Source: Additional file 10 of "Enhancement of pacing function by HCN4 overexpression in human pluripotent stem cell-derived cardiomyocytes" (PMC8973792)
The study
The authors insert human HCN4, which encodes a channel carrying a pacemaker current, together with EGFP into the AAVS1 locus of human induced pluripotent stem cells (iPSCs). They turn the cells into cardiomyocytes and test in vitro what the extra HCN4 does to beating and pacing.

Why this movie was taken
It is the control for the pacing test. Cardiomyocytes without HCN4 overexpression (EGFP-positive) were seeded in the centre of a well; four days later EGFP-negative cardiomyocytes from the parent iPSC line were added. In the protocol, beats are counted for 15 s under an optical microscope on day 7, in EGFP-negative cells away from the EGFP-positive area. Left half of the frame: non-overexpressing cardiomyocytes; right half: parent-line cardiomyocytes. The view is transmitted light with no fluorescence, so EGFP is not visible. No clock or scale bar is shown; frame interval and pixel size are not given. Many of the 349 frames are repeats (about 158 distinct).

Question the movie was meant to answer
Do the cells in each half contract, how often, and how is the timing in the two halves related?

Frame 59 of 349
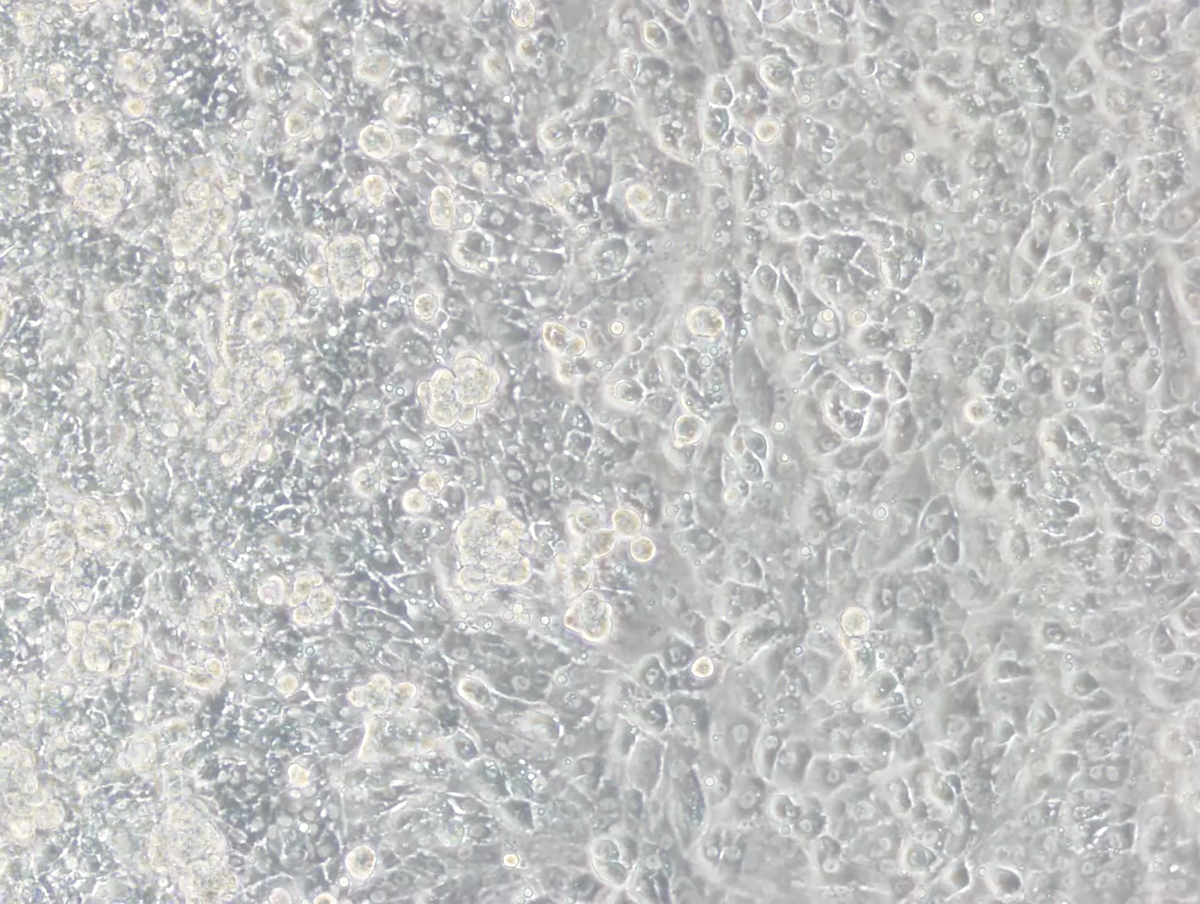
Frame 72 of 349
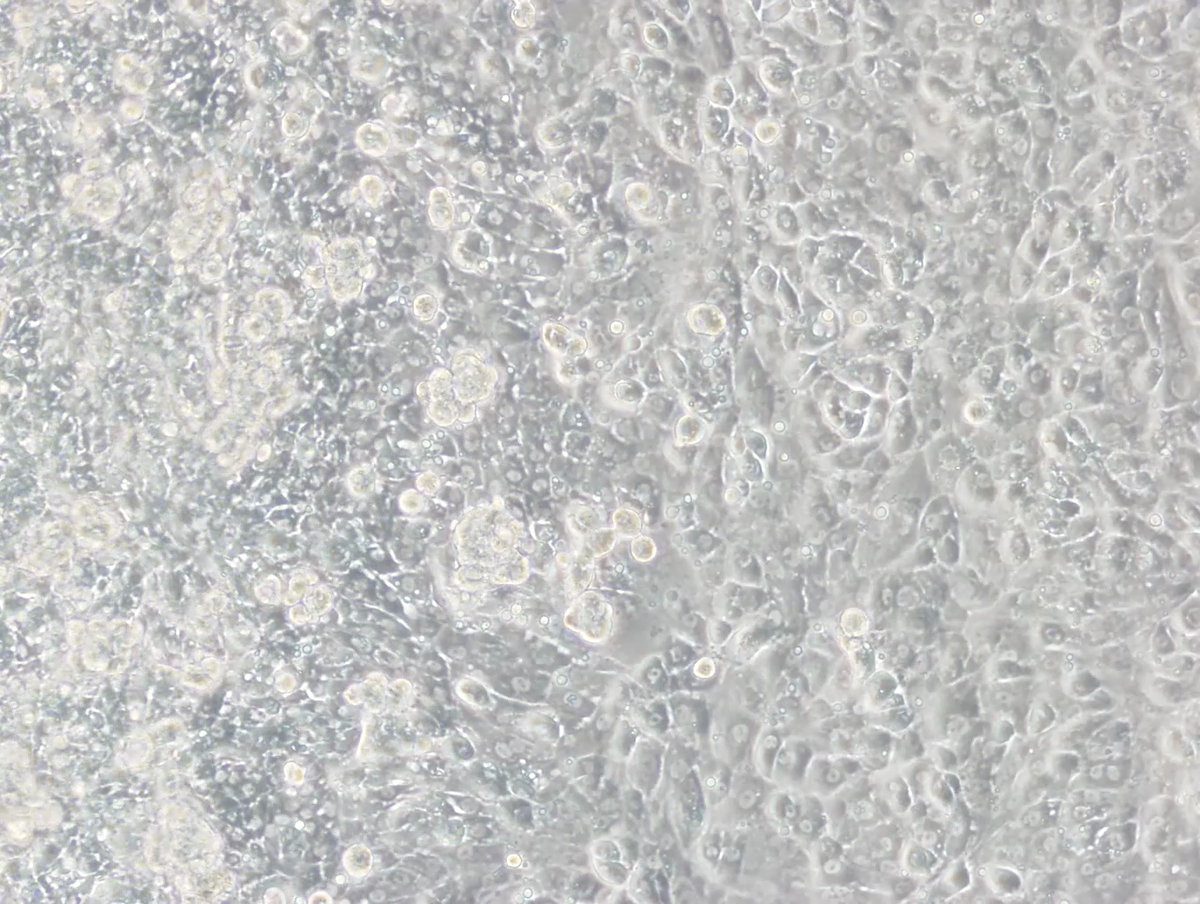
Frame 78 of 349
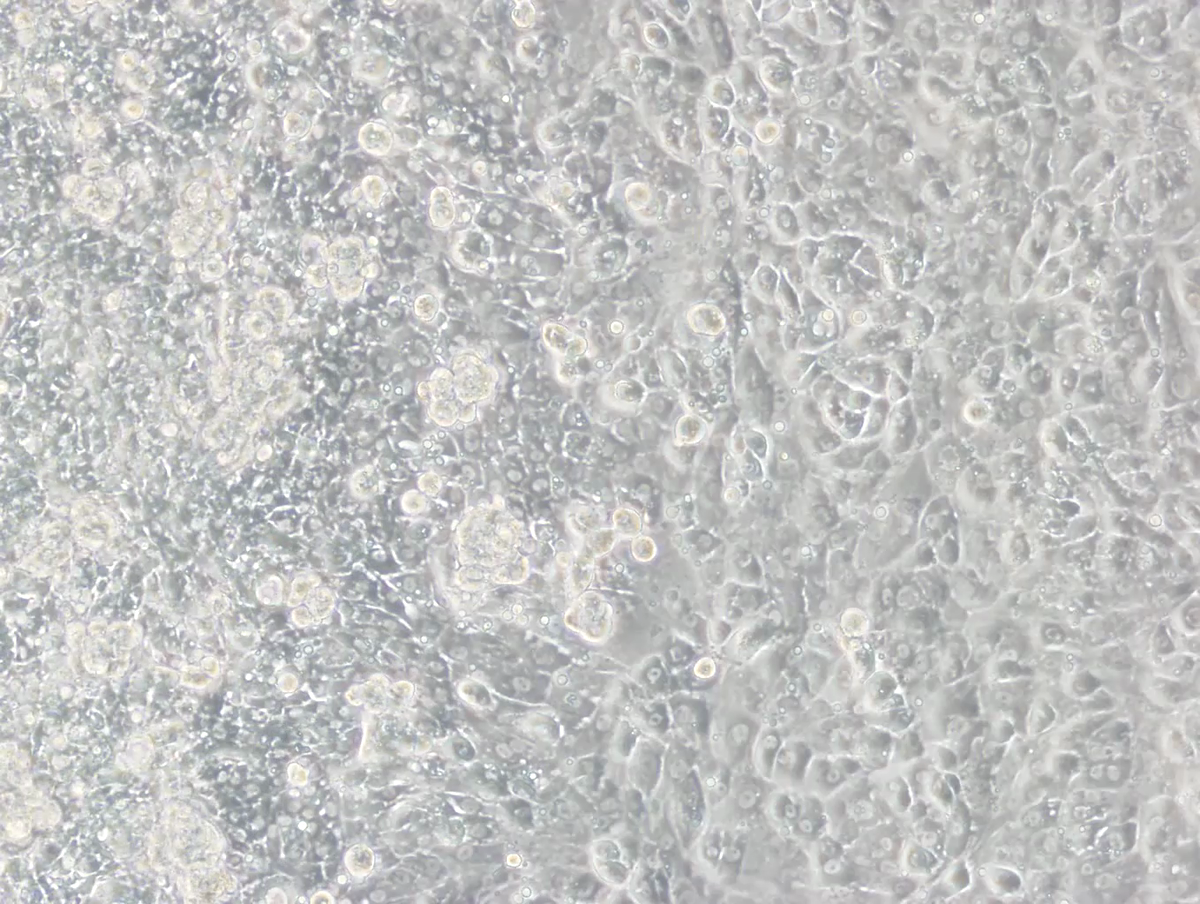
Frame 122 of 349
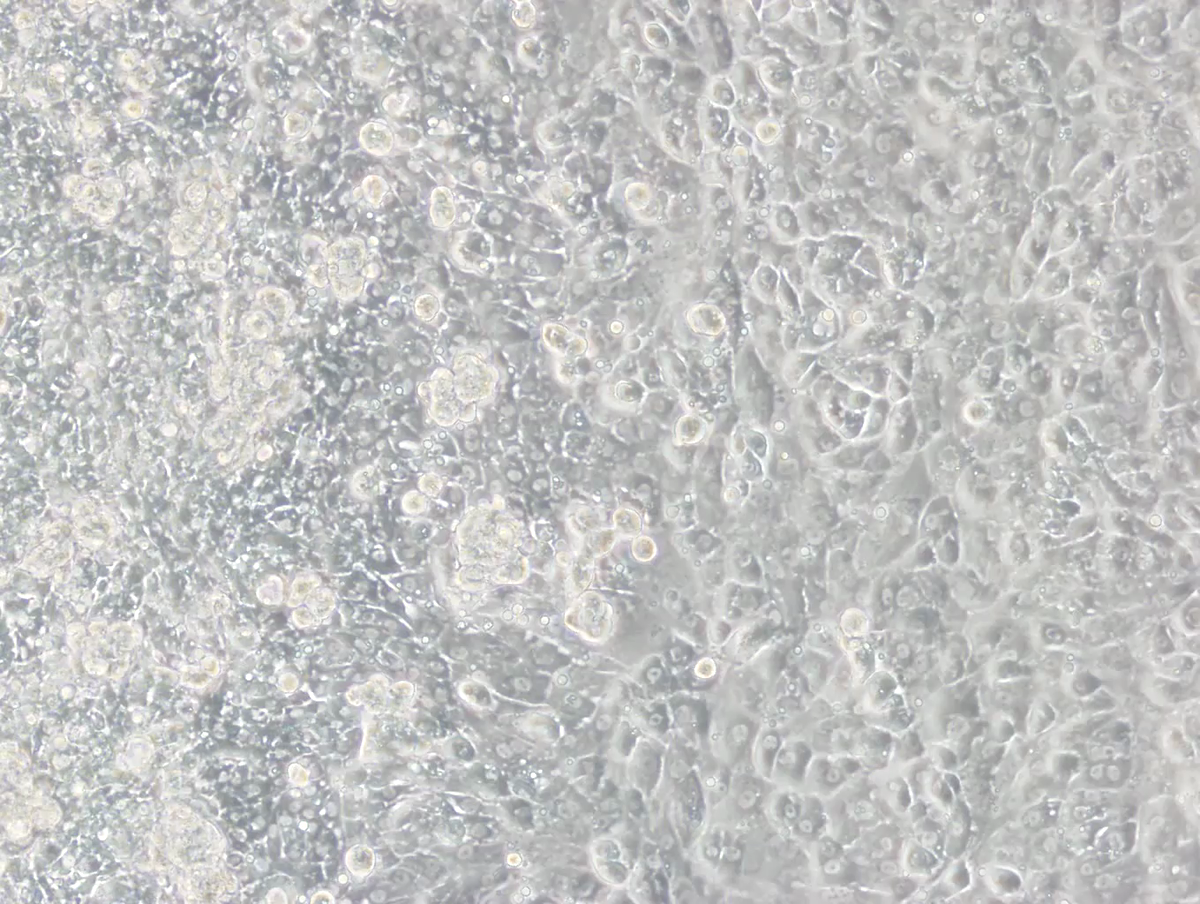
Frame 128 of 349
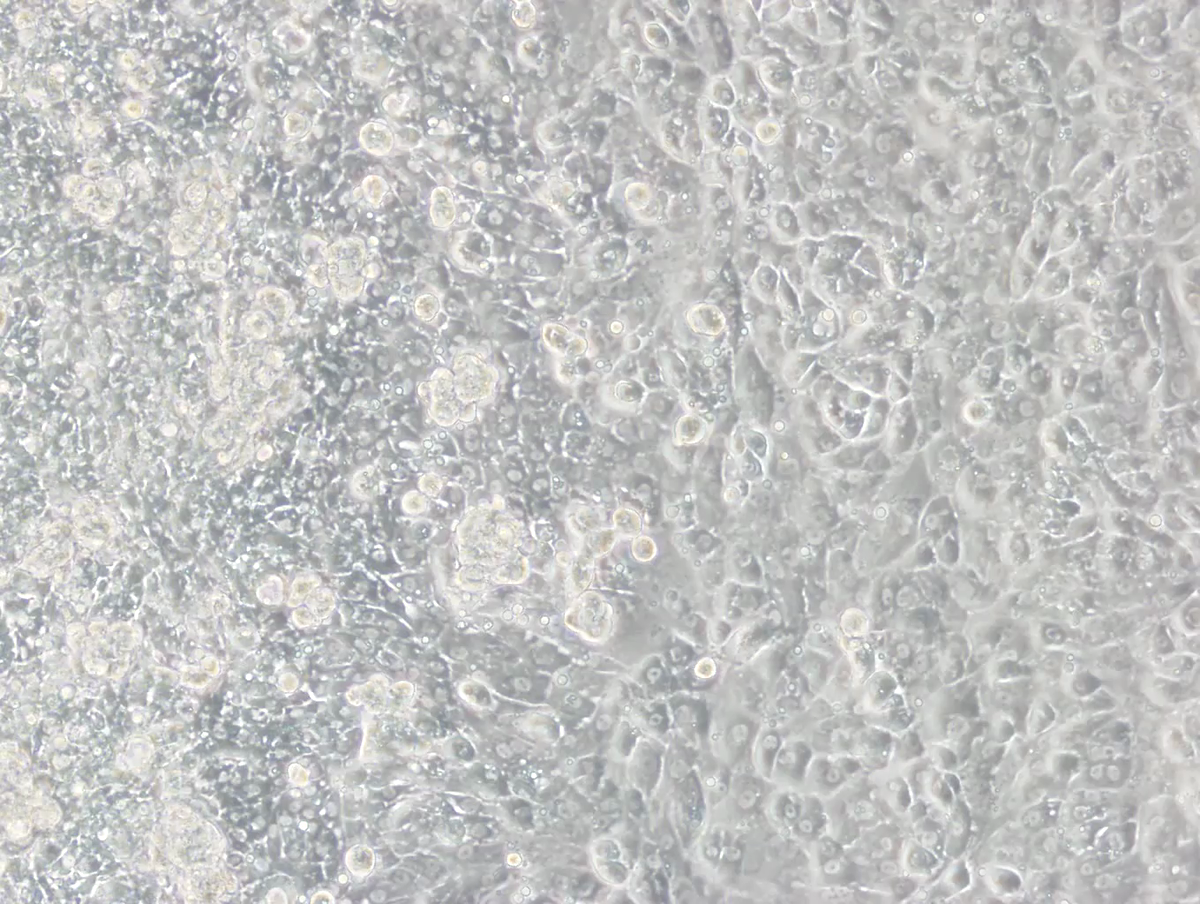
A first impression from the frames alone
The seeded side moves first even without added HCN4. Frames: deep dense-side cells move at 54, 129, 206 and 290. At 129 almost no parent-line cells have moved, and at 206 only the deepest dense cells move slightly. The monolayer is broadly shortened at 59, 136, 213 and 296. Inference: being seeded four days earlier and at higher density may itself favour that side as the leading site or entry point. If so, a seeded-side lead in the HCN4 culture would not by itself show that HCN4 captured the rhythm. Alternatives are an impulse arriving from outside the field on that side, or earlier visible movement in a thick layer.

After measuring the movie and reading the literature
Seeded side contracts first with or without HCN4
In one control culture and one HCN4 culture, the dense patch of heart cells seeded first was further into each contraction than the neighbouring cells in almost every beat, so seeing that side move first does not by itself show that the added pacemaker gene is in charge.

What the claim needs most cannot be run here: a voltage or calcium map, swapped seeding, matched density and a view of the whole well. This report is about which side moves first, not which side fires first, in one control field and one HCN4 field.

The movement order is real. The control movie has four beats, 1:1 in both halves. True images come only about every 6.3 file frames, so the order appears because beats are caught at different phases. Scaled to each tile's own contraction, and with the contracted reference taken from other beats, the dense side is ahead in 4 of 4 beats: differences of 0.16, 0.20 and 0.18 in three, and 0.09 in the second image of the other, in 6 of 6 row bands each time. Quiet frames differ by 0.013 or less. The first image of that third beat shows no half-wide lead; only the far left edge has moved. The lag is roughly 0.05 s, if the file plays at 24 frames per second.

The HCN4 culture shows the same order clearly in 8 of 9 upstrokes and weakly in one. Two cultures without a boundary show no lead of this size. A seeded-side lead therefore does not separate these two cultures, and that part of the reader's argument stands.

Several results limit it. Earliness also tracks texture and amplitude. Amplitude-matched tiles still favour the dense side, but after adjustment one of the three mid-upstroke control images no longer excludes zero, and almost no tiles can be matched for texture. The control front is not smooth: cells near the boundary precede some deeper ones. A thick layer that shortens sooner remains possible. In the day-27 non-overexpressing movie the small differences all lean left, so a minor camera effect is not wholly excluded.

Cause is untested. Age, density, thickness, line and position differ together, and the impulse may start outside the field. Density alone would predict slower cells, not faster ones (PMC7789971).

The paper's claim survives: it rests on rate, 8.8 against 4.0 beats per 15 s in the same layout, and its caption already calls the control parent cells 'paced'. It reports no timing in what I read. The nearest earlier work, from the same group, found that aggregates without added HCN4 raise the partner's rate (PMC4575154). What is new is only the shared order of movement.

Verdict: a real but modest observation, useful as a caution, with its cause open.

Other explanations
1. The impulse starts outside the field and enters from the left. Compatible with the main account; the far-left movement at frame 210 fits. About 40% that the true start is outside the field.
2. Electrical activation is nearly simultaneous, but the thick layer shortens sooner or faster. For: earliness tracks texture and amplitude; too few texture-matched tiles to test; the HCN4 lag grows from 0.16 to 0.34 image intervals between 10% and 70%; columns near the boundary precede columns 2-4 in the control. Against: amplitude-matched tiles still favour the left; no amplitude link within the left half; onset lags in HCN4 (0.26 vs 0.05 at frame 82). About 30%.
3. The right is passively pulled. Against: cells deform individually out to the right edge. About 5%.
4. Camera readout or codec. Against: quiet frames are flat; in the day-27 non-overexpressing movie left-right differences are 0.014-0.040, against 0.16-0.20 here. For: those small values are all positive, and amplitude-matched tiles there favour the left by 0.06-0.13 (7, 11, 14, 13 of 18 tiles; intervals of the adjusted effect all include zero). The HCN4 day-27 movie leans slightly right at frame 71. Same camera orientation is assumed. About 5%.
5. Dense cells pace faster. Against: density lowered hiPSC-CM rate about twofold (PMC7789971).

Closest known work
Nearest: PMC4575154 (opened; same group, 2015): hiPSC-CMs beat 2.8 per 15 s alone, 9.2 with aggregates lacking added HCN4, 13.8 with HCN4 aggregates. Same: added clustered cells raise the partner's rate without HCN4. Differs: mouse aggregates, added after the monolayer; rate only. Left as new: the order of movement across the boundary, and that it is the same in the control and HCN4 movies.
PMC8973792 (opened): source; rates and the 'paced' caption, no timing.
PMC7789971 (opened): denser hiPSC-CMs beat more slowly alone; no boundary.
PMC8178324 (opened): joined clusters take the slower rhythm; no lead.
PMC5684290 and PMC5877903 (abstracts only): stable cells set rhythm in silico; pacemaker-cell density and layout shape automaticity in silico.

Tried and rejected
Raw frame difference (biased by texture). Optical flow (unreliable in blended relaxation images). Copied or looped beats (rejected). Camera readout (not supported, not wholly excluded). Texture matching (only 2 usable control tiles, none in HCN4; inconclusive). Relaxation order (mixed: boundary cells first, deep left and parent side later). A check failed on an index error in one script and was rerun as a check. My earlier '8 of 8' HCN4 count is corrected: frame 43 was weak (left-ahead share 0.64, inside the range of the control movie's quiet frames), and the ninth upstroke (345) was added.

